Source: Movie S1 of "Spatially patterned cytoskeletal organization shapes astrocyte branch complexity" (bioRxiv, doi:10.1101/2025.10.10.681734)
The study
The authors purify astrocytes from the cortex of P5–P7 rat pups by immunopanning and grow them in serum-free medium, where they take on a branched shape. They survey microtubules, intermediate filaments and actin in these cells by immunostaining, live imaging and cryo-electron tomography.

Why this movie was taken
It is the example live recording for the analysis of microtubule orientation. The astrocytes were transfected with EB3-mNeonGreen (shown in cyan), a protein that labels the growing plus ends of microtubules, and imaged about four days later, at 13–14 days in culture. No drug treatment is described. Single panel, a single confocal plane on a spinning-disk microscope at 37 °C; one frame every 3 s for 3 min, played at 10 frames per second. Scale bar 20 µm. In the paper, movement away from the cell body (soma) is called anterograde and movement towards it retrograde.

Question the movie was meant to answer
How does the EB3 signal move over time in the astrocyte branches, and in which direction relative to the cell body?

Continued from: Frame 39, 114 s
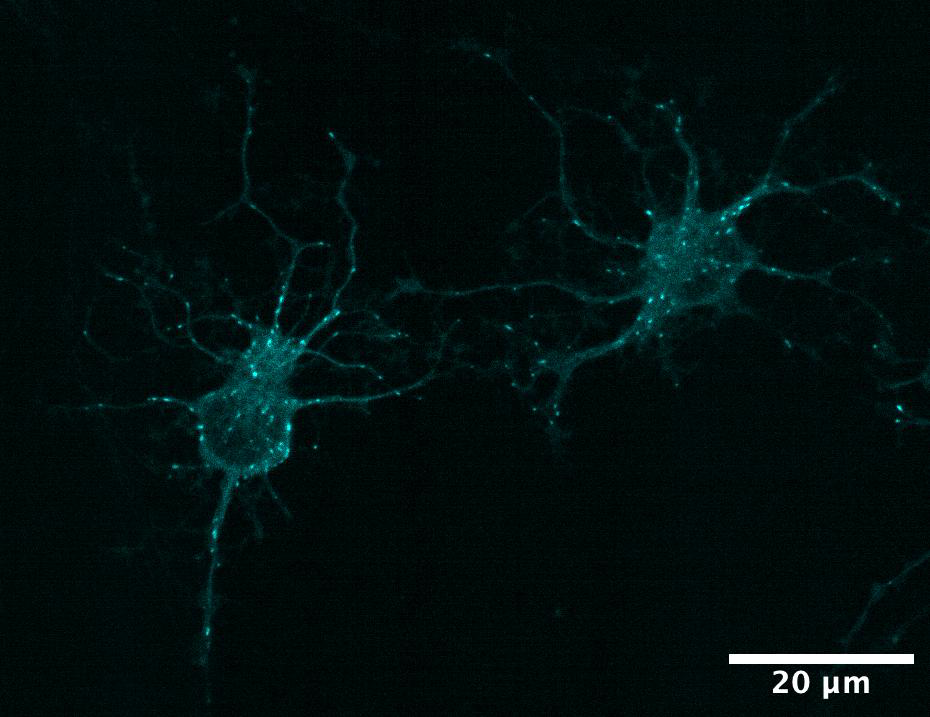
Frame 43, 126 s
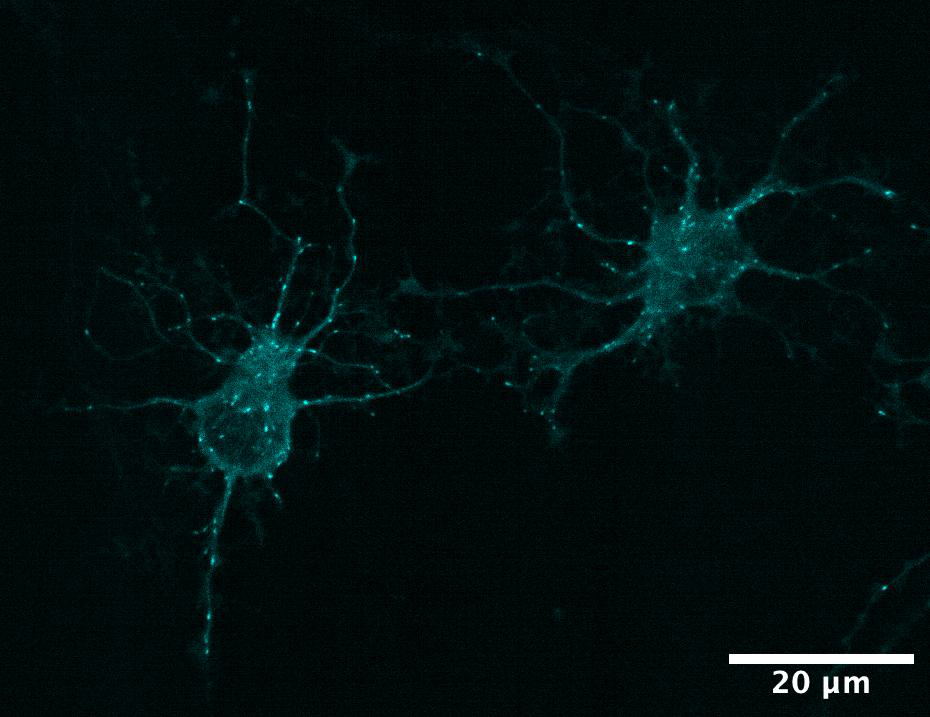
Several microtubules are growing outward in single file along one left upper branch, at different rates. Three EB3 comets keep their order there: the two farther from the soma grow about 1.1–1.3 µm in 9–12 s (0.10–0.12 µm/s), while the one behind probably covers 2.4 µm (0.2 µm/s). Differences at individual ends or along the branch therefore also affect elongation. In the neighbouring branch, an end grows nearly 2 µm into the fork at the bend between 117 and 126 s.

In the leftmost process, the inward comet continues toward the soma until about 123 s, roughly 2.4 µm in 18 s overall (0.13 µm/s), a secure example of a plus-end-in microtubule. An inward shift also occurs in a lateral branch by 117 s, but fine processes cross there and its origin is unclear.

Some runs slow near branch ends: a comet in a short lateral process decelerates beside the tip, and one in the long lower process stalls after about 2 µm. Another bright end at the mouth of the long lateral process at 117 s probably enters its base, supporting supply from the soma. EB3 vanishes beyond the left swollen tip but returns near the right cell's upper outer tip.

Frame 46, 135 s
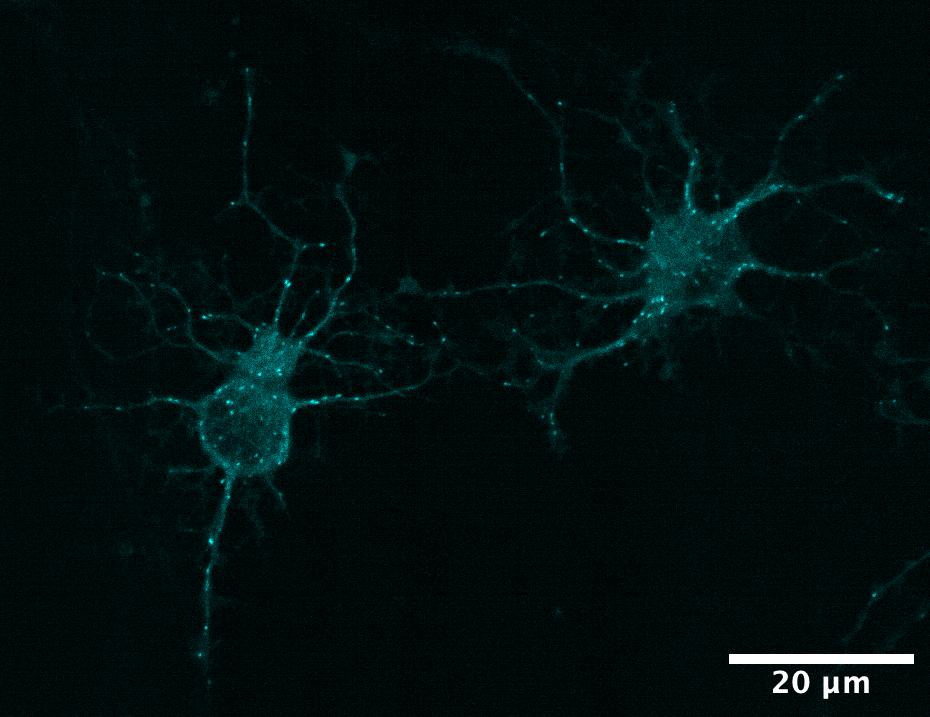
Growing microtubules now enter finer arms at branch points, still mostly pointing outward. In the left astrocyte, the end that reached the fork at the bend by 126 s probably continues into the thin link, its short side arm, where an EB3 comet advances about 1 µm between 132 and 135 s (roughly 0.3 µm/s). This end therefore probably followed the side arm rather than the longer main branch; branch geometry or existing microtubules may have guided it.

Speeds still differ. A comet in a short process below the left soma grows nearly 1 µm to the tip in 3 s, then fades, whereas one in an upper lateral process creeps about 0.9 µm in 9 s. In the right cell, an outer branch carries a comet about 1.5 µm to its end.

EB3 is lost from the right cell's longest upper tip by 132 s, while its long branch toward the neighbour refills. No new retrograde run can be followed securely; crowded bases remain unresolved.

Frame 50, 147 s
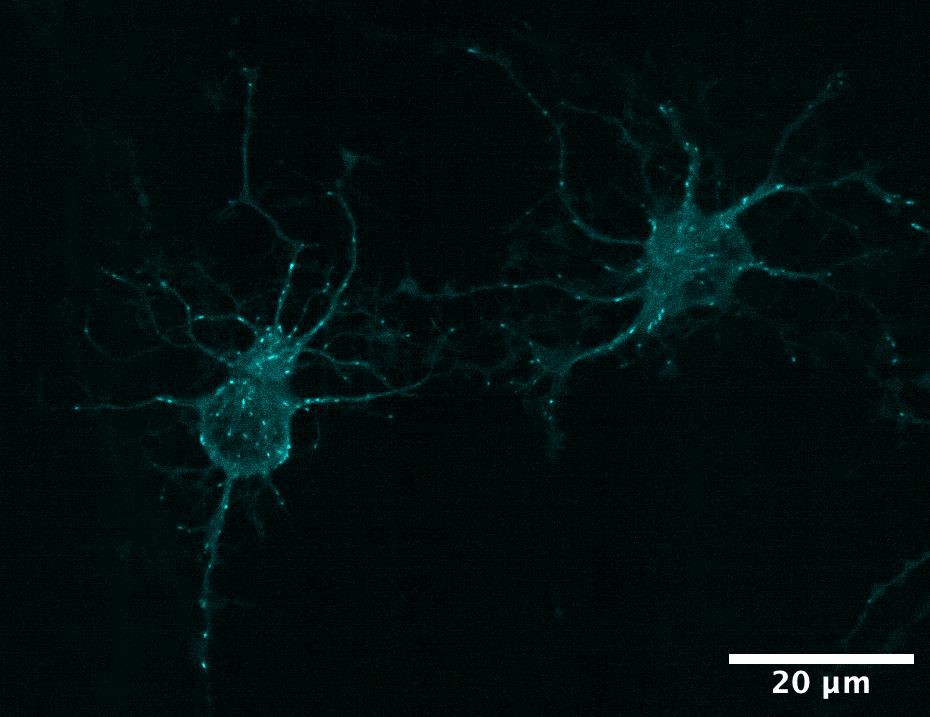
A plus end again grows toward the soma in the fine tail below the left cell's long lower process, as one did at 24–42 s. This EB3 comet moves inward in every frame from 135 to 147 s, about 1.9 µm in 12 s (0.16 µm/s), brightening near the swelling. Recurrence in the same tail points to plus-end-in microtubules anchored or nucleated near that distal end, or to a process of another cell joining it.

Outward growth continues elsewhere. In the branch leading to the fork, one comet grows about 0.7 µm from 144 to 147 s. A neighbouring thin branch carries a bright end outward at only about 0.1 µm/s, so speeds still differ locally. Higher in the lower process, a comet probably grows about 1.7 µm outward in 6 s.

From 141 s, bright streaks become somewhat more frequent in the left lower soma and at the upper pole, many lying along the pole toward the branch bases. This could be new growth, but fine processes around the soma also come into view, so part of it is probably a small focal shift.

EB3 returns to the right cell's longest upper tip by 144 s, while its upper outer tip dims. Directions within the crowded soma remain unresolved.

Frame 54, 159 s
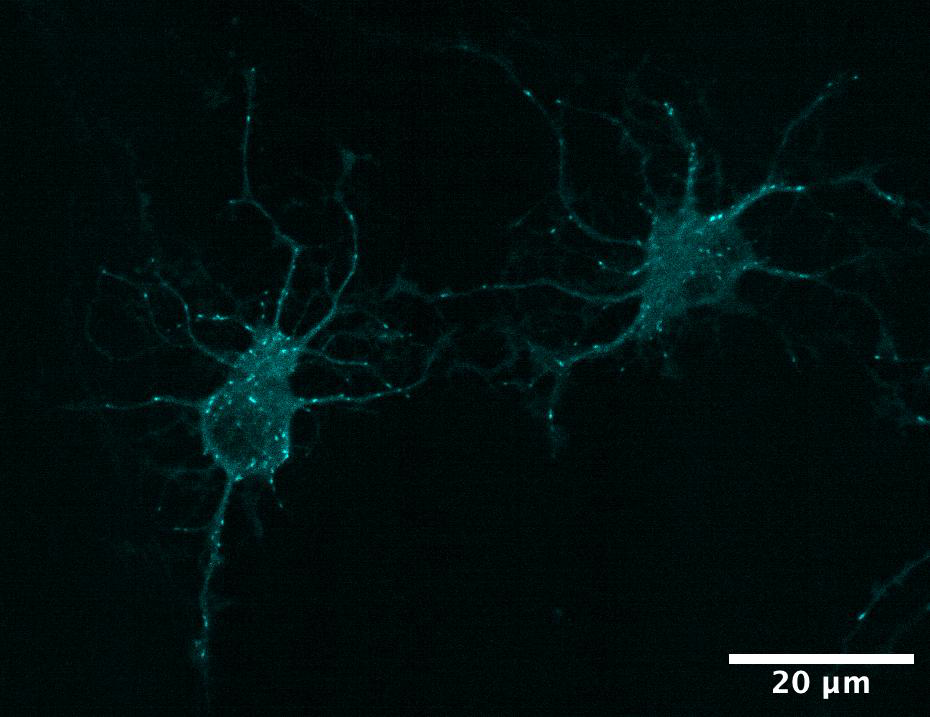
The inward-growing end in the left cell's lower tail reaches the swelling, completing a retrograde run. From 147 to 153 s its EB3 comet moves about another 1.4 µm toward the soma and meets an outward comet; over 135–153 s it covers roughly 3.3 µm (0.18 µm/s). A single replacement cannot explain seven consecutive inward positions. EB3 then stays at the swelling, where separate comets can no longer be told apart.

Elsewhere plus ends still grow outward. In the left astrocyte's curved upper branch, one comet advances at every step from 150 to 159 s, about 2 µm (0.22 µm/s), with another behind. The leftmost process carries one about 1.6 µm outward by 156 s before it disappears. In the right cell's upper outer branch, an end creeps about 1.4 µm in 12 s, slightly past the usual tip signal. In its long branch, a comet moves slowly outward, still short of the swelling, as another approaches.

Growing ends thin at the left soma's upper pole and over the centre of the lower soma by 159 s, ending either a modest burst of growth or a passing focal shift.

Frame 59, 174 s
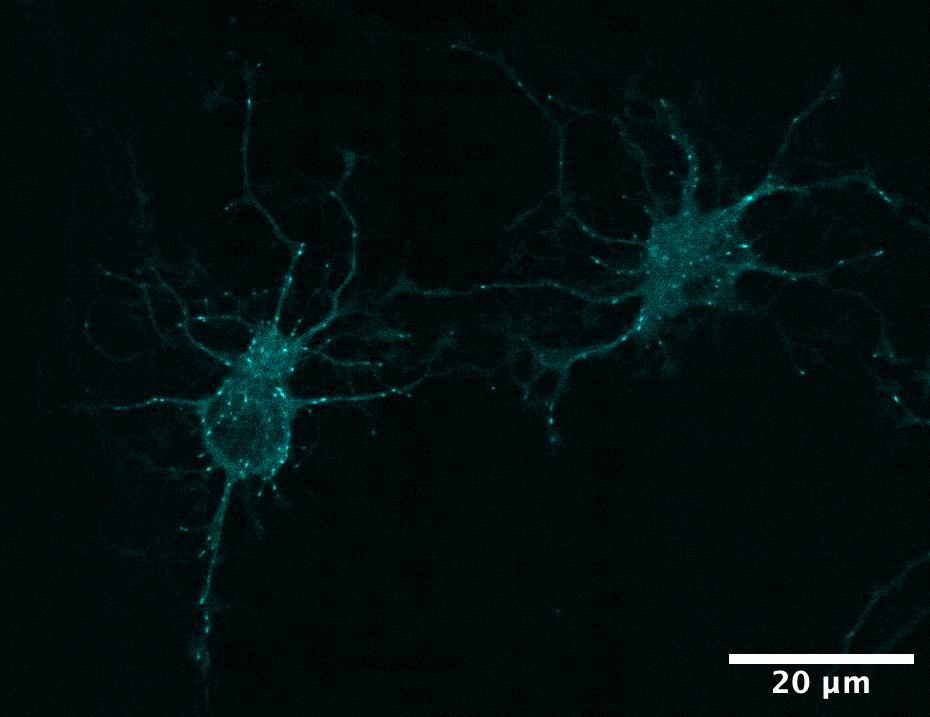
Plus ends keep growing outward near the branch ends, often slowly, with another inward exception. In a short lateral process of the left astrocyte, one EB3 comet creeps about 1.5 µm toward the tip in 15 s (0.1 µm/s). In the right cell's long branch, the lingering comet edges about 1.5 µm farther out before it is lost by 174 s, short of the swelling. It was therefore growing slowly, not fully stopped, with another end still behind it.

In the right cell's lateral branch pointing away from its neighbour, a comet near the fork moves inward about 1.2 µm from 159 to 168 s (0.13 µm/s), where another had done so at 24–42 s.

A bright end approaches the left cell's bend from 165 s at about 0.1 µm/s. That is the pace of many ends in this branch before the bend, so it gives no further support for slowing by curvature.

EB3 leaves the right cell's upper outer tip but appears at the end of a lateral branch. Growing ends crowd the left soma's lower rim again, whereas its upper pole stays relatively sparse, although focus may contribute.

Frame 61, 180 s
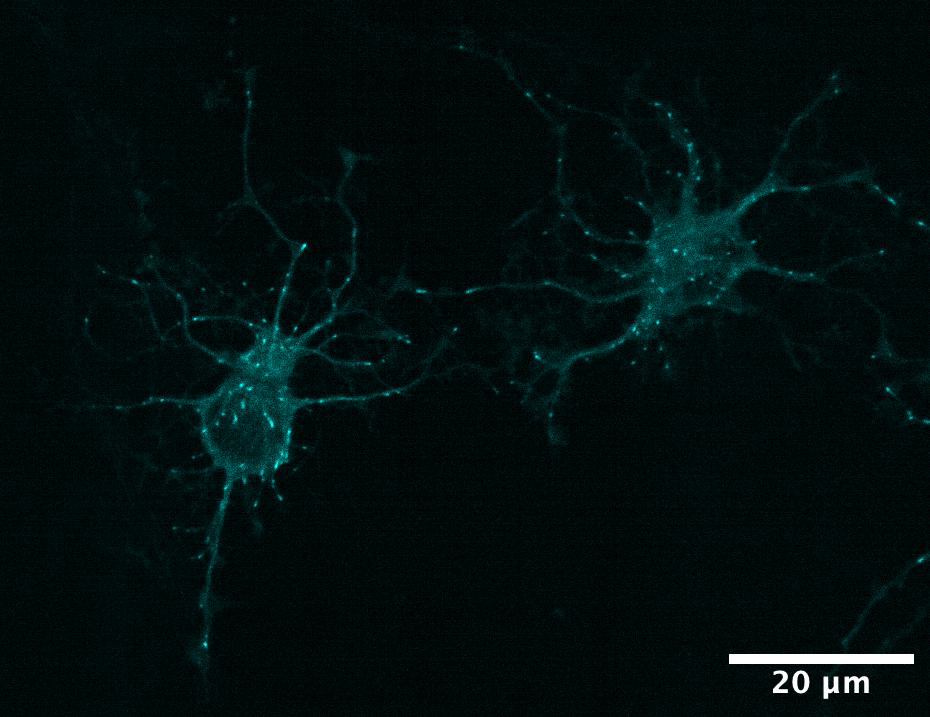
Microtubules finish the recording still growing mostly outward. In two short processes below the left soma, EB3 comets each advance about 1 µm toward the tip in 6 s (0.15–0.2 µm/s). Within the soma, streaks beside the probable nucleus run toward the lower rim, and one probably advances about 1 µm from 177 to 180 s, again suggesting supply to these processes.

In the right cell's long branch, EB3 reappears just short of the swelling at 177 s and edges outward while its follower advances about 1.5 µm. The comet I called lost at 174 s may therefore only have paused or left focus, although a new end is possible. The end at the left bend still moves at about 0.1 µm/s, and the lower process loses most of its batch.

Over 3 min, the great majority of runs that can be followed are anterograde, with a small retrograde minority, so growing microtubules are predominantly but not uniformly plus-end-out. In developing neurites, EB comets are also mostly anterograde even though many stable microtubules point the other way (PMC12718633). EB3 alone therefore cannot show whether the stable microtubules here follow the same pattern.

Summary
These branched astrocytes continually renew microtubules inside branches that largely keep their shape. EB3 gathers at plus ends adding tubulin, so comets report polymerisation; stable and shrinking microtubules are mostly unseen. From 0 s, growing ends occupied both somata, main branches and fine processes, and by 12–21 s followable comets were growing away from the soma. For outward runs of 18 s or more, the median speed was about 0.11 µm/s (middle half 0.07–0.14), with bursts up to about 0.3, and speeds differed even between comets in one branch (117–126 s). This is slower than the mean of 0.33 µm/s reported in HT-1080 cells (PMC8606533). Tips lost and regained EB3 without collapsing, as expected if individual ends stop growing while older microtubules and other filaments hold the branch. Comets often came in uneven batches, as in the right cell's curved upper branch at 51–63 s. Ends repeatedly entered or crossed distal swellings (36–51 and 87–108 s in the right long branch; 0–9, 69–87 and 102–117 s in a left upper branch) and rounded a bend into a thin link (84–117 s). Growing ends over the centre of the left lower soma rose at about 63–98 s while its rim thinned, so focus probably contributed. Predominantly plus-end-out tracks should let most kinesins carry cargo outward and dynein inward; transport itself was not imaged.

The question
In the branches, EB3 moves as discrete comets, predominantly anterograde, so most growing microtubules there are plus-end-out. Along 20 traced branches, about 130 clear runs of at least 18 s went outward and six inward, with about two in each direction expected by chance. Good outward examples are the right long branch at 36–51 and 66–108 s and the left curved upper branch at 150–159 s. A retrograde minority is real: the fine tail of the left lower process at 24–42 s (2.4 µm) and 135–153 s (3.3 µm), the left leftmost process at 105–123 s (2.4 µm, passing an outward comet), the right cell's lateral branch at 24–42 and 156–168 s, and probably its upper outer branch at 36–42 s. Their share is uncertain: crowded branch bases, the 3 s interval and the single focal plane hide some runs, and unlabelled stable microtubules may be oriented differently.

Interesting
1. Comets fill and leave branches in batches (right curved branch, 51–63 s; left lower process, 84–93 s). Entry from the soma or local rescue may be clustered in time. Confidence is moderate for the pattern and low for the cause: chance or focus could mimic it. Longer volumetric recordings, with event times compared against a random model, would test this.

2. Two inward comets used the same fine tail beyond the swelling of the left lower process. Plus-end-in microtubules may be nucleated or anchored near distal endings; the γ-tubulin partner Cep215 has been found in glial processes as well as at centrosomes (PMC7550586). Confidence is high for the direction, moderate that the tail belongs to this cell, and low for local nucleation. Sparse membrane labelling, staining for γ-tubulin and Cep215 at tips, and EB3 imaging after cutting the process would distinguish these.

3. Growing ends are dense at the left soma's upper pole, where several branches converge, with most at about 45–63 s. The pole may hold a nucleating site or simply funnel microtubules into branches. Confidence is high for the crowding, low for nucleation. Staining for γ-tubulin, centrosome and Golgi, plus regrowth after nocodazole washout, would distinguish these.

